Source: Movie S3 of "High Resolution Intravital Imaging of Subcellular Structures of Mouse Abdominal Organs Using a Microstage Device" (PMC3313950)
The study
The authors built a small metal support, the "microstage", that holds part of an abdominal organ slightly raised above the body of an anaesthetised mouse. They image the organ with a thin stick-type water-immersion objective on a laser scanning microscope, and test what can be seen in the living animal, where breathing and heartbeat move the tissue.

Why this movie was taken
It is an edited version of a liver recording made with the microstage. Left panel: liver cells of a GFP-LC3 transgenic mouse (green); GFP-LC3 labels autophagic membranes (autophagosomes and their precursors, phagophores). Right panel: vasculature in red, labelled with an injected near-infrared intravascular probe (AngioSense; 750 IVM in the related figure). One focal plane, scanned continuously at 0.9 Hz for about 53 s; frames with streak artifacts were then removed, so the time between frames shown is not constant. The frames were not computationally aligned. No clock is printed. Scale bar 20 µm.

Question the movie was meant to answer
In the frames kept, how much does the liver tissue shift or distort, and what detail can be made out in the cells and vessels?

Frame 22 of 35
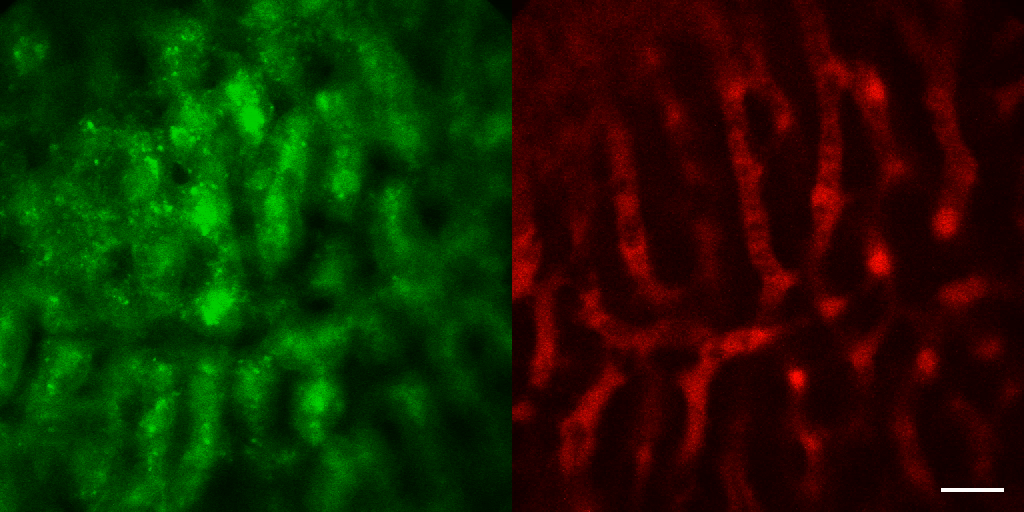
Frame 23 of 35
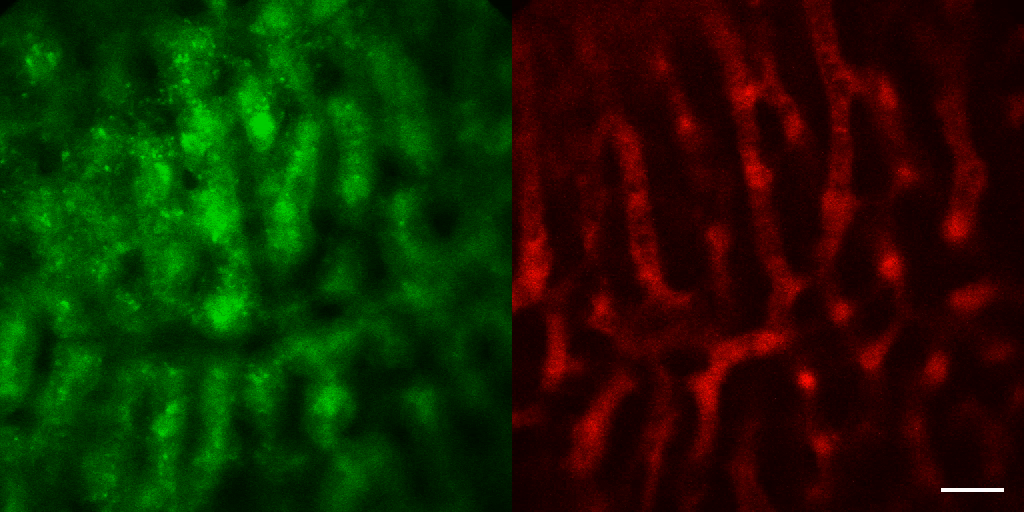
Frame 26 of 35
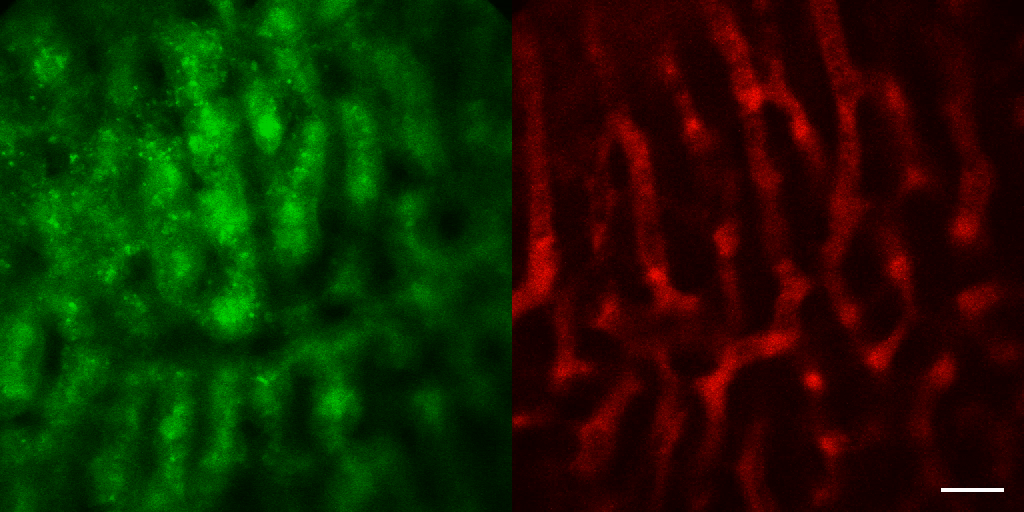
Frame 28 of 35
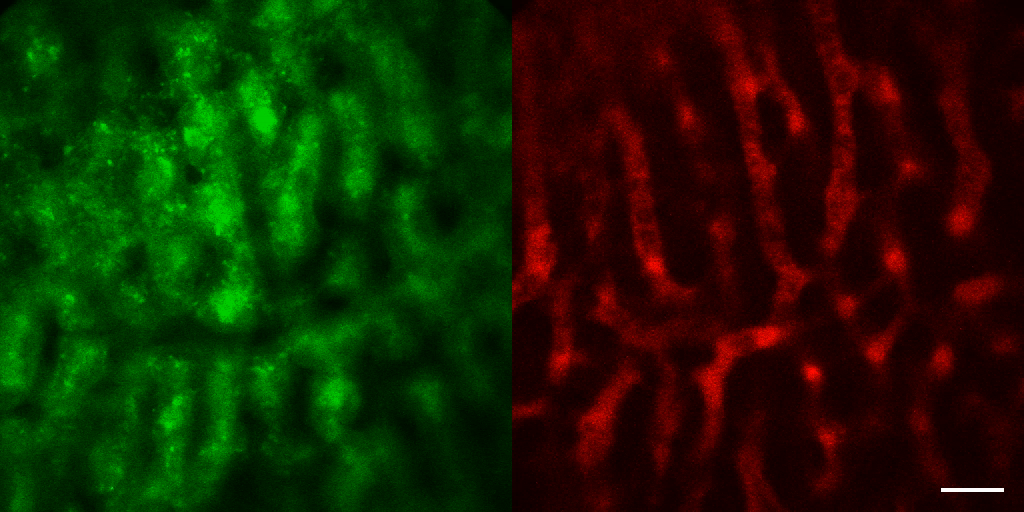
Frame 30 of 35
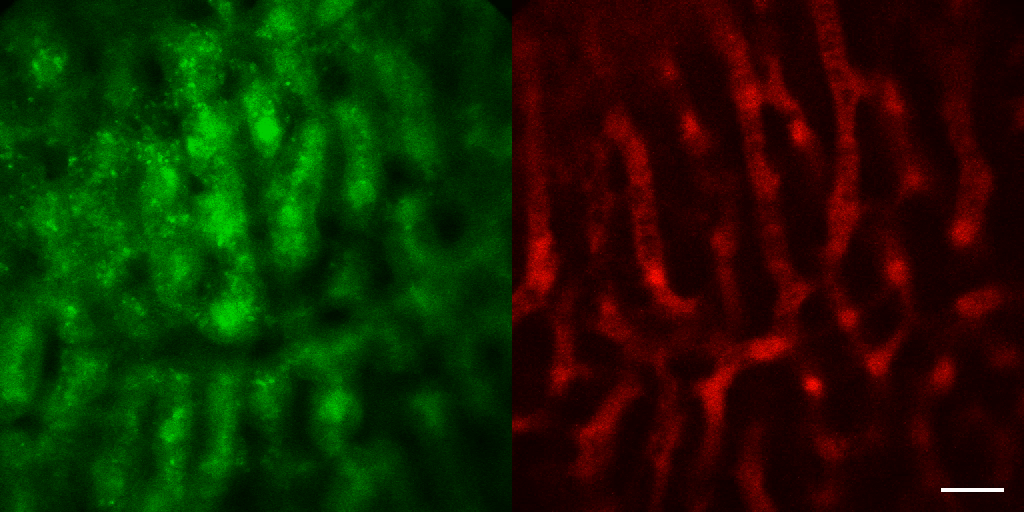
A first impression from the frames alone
One sinusoid's red-cell file creeps and almost stops while neighbouring sinusoids keep exchanging cells. Seen: from frame 21 the same ladder of AngioSense-excluding gaps can be followed between consecutive scans. It advances about 1.5 µm between frames 21 and 22, and only about 1-2 µm over frames 30-35. The pattern in neighbouring sinusoids keeps changing. Earlier, at frames 16-20, this vessel's pattern was replaced from scan to scan. Known: sinusoidal flow is heterogeneous and can be intermittent. Inference: a switch from passing flow to near stasis within tens of seconds in one vessel suggests local control or local obstruction, not a fall in whole-organ perfusion. Pressure from the support is an alternative.

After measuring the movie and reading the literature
One liver capillary nearly stalls beside flowing neighbours
In a living mouse liver, dark gaps that are probably blood cells slowed to a crawl of about 1 and then roughly 0.2 micrometres per second in one tiny vessel for some 20 seconds, while two neighbouring vessels mostly showed a new pattern at each scan; stop-and-go flow of this kind is already known in liver.

What cannot be tested comes first. There is one creeping sinusoid, in one animal and one recording at about one scan per second. Neighbour speeds, cell identity and support pressure cannot be measured from these files, so the cause stays open.

Liver sinusoids are narrow, low-pressure vessels in which blood cells travel nearly in single file. In Movie S3 the dye marks plasma and cells appear as dark gaps. The claim was that one such file nearly stops from frame 21 while neighbours keep exchanging cells.

I recovered true scan times by matching S3 to unedited Movie S2: frames 21-35 span 23.3 s. I registered tissue on the green channel, straightened three sinusoids and asked whether each pattern survives to the next scan. In the left vessel it did in 9 of 9 one-scan pairs from frame 21, but in 2 of 10 before frame 20. In the central and right vessels it did in 0 of 9 and 1 of 9. The left pattern moved about 1.1 um/s in frames 21-25, while landmarks moved at most 0.11 um in the pairs checked. Later it moved roughly 0.2 um/s. Aliasing and simple drift are therefore unlikely.

Several measurements weaken the story. Frames 1-3 also persist, so the vessel was probably slow, then fast, then slow: intermittent rather than a single switch. The direct comparison of frames 28 and 35 disagrees with the summed late displacement, so the final speed is rough, and fixed structures may contribute there. A separate local-matching map distinguishes the left vessel's early and late periods poorly (0.59 vs 0.66) and shows some rise in the right vessel. Partial slowing elsewhere is possible; loss of pattern in neighbours is not a speed measurement.

As to cause, large dark bodies at frames 16, 18 and 19 precede the creep, so a passing leukocyte-like cell could be involved, but it is one unlabelled event. Tissue shift from breathing or the support is possible, though creep began before the frame-23 shift and lumen width did not change. 'Local' is supported only against two neighbours; 'local control' and 'obstruction' are inference.

The source paper says only that moving blood cells are visible in liver, and Figure 3D follows one slow cell in pancreas. Intermittent liver flow is already known: PMC2364062, which I opened, says so and cites MacPhee et al. 1995, which I did not.

Verdict: a real observation in one vessel, a partly supported reading, and known physiology. Only the rough time course is new, so interest is low.

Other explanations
Alternatives to slowing confined to this vessel (sum about 30%):
1. Several sinusoids slowed, this one most: about 17%. For: right vessel 0.26 to 0.31 in strips (p=0.10), 0.26 to 0.47 at one map point. Against: 0/9 and 1/9 neighbour pairs match.
2. Fixed wall structures brought into focus: about 9%, mostly for frames 28-35. For: field shifts after frame 23, late motion is tiny, end-spot brightens from 125-143 (23-27) to 171-197 (28-35), a check. Against: motion relative to landmarks at 21-25, starting before the frame-23 shift; same-direction lags.
3. Aliasing of fast cells: about 3%. Against: irregular pattern kept in 9/9 pairs with coherent small lags.

Possible CAUSES, none tested:
a. Plug by a large cell, possibly a leukocyte (about 25%). For: large dark bodies at frames 16, 18, 19; minima at pixel 138 then 113-123 would be 5-8 um in one scan in the creep direction. Against: unlabelled, identity between scans uncertain, one event, no plug seen in place.
b. Pressure or tissue distortion (about 25%). For: lateral shift up to about 6 um, frames 23-34. Against: creep at 21-22 precedes it; frames 11 and 15, shifted 8-12 px, fall in the epoch of replacement; frame 35, back near 8 px, still slow; lumen width 6.9 vs 7.2 um.
c. Other or undetermined, including upstream/downstream pressure balance (about 50%).

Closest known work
Nearest opened: PMC2364062 states liver blood flow is intermittent, citing MacPhee et al. 1995, and shows tumour cells blocking sinusoid entrances. Same: intermittent sinusoidal flow. Differs: injected tumour cells, no time course of one vessel's blood cells.
MacPhee, Schmidt & Groom 1995, 'Intermittence of blood flow in liver sinusoids, studied by high-resolution in vivo microscopy' (Am J Physiol 269:G692): NOT opened, not found in the search; known here by title and citation only.
PMC2410252 (opened): counts mouse sinusoids containing flow. Differs: toxic injury, no cell tracking.
PMC5958313 (opened): absent or intermittent flow near Listeria foci. Differs: infection.
PMC7527534 (opened, passages): review, says sinusoid flow can be monitored.
PMC3313950 (source, opened): one slow cell in pancreas, Fig. 3D.
Left as new: only this one vessel's rough time course.

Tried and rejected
S3 frame order as a clock: replaced by S2 timing. Apparent narrowing of the left vessel (about 4.4 to 2.5 um, crude measure): not reproduced with a wider background-corrected measure (6.9 vs 7.2 um). Whole-field map: less specific than strips, several short spots also high; reported as evidence against a clean one-vessel effect. First map attempt gave no output. Wide-lag search in frames 4-20: peaks 0.46-0.66 with scattered signs, so earlier speed is unmeasured. Positive control: an artificial 1.3 um shift with added noise was recovered at 0.94 or better (5th percentile) in all three vessels; it omits focus changes and tissue distortion, so it is optimistic.

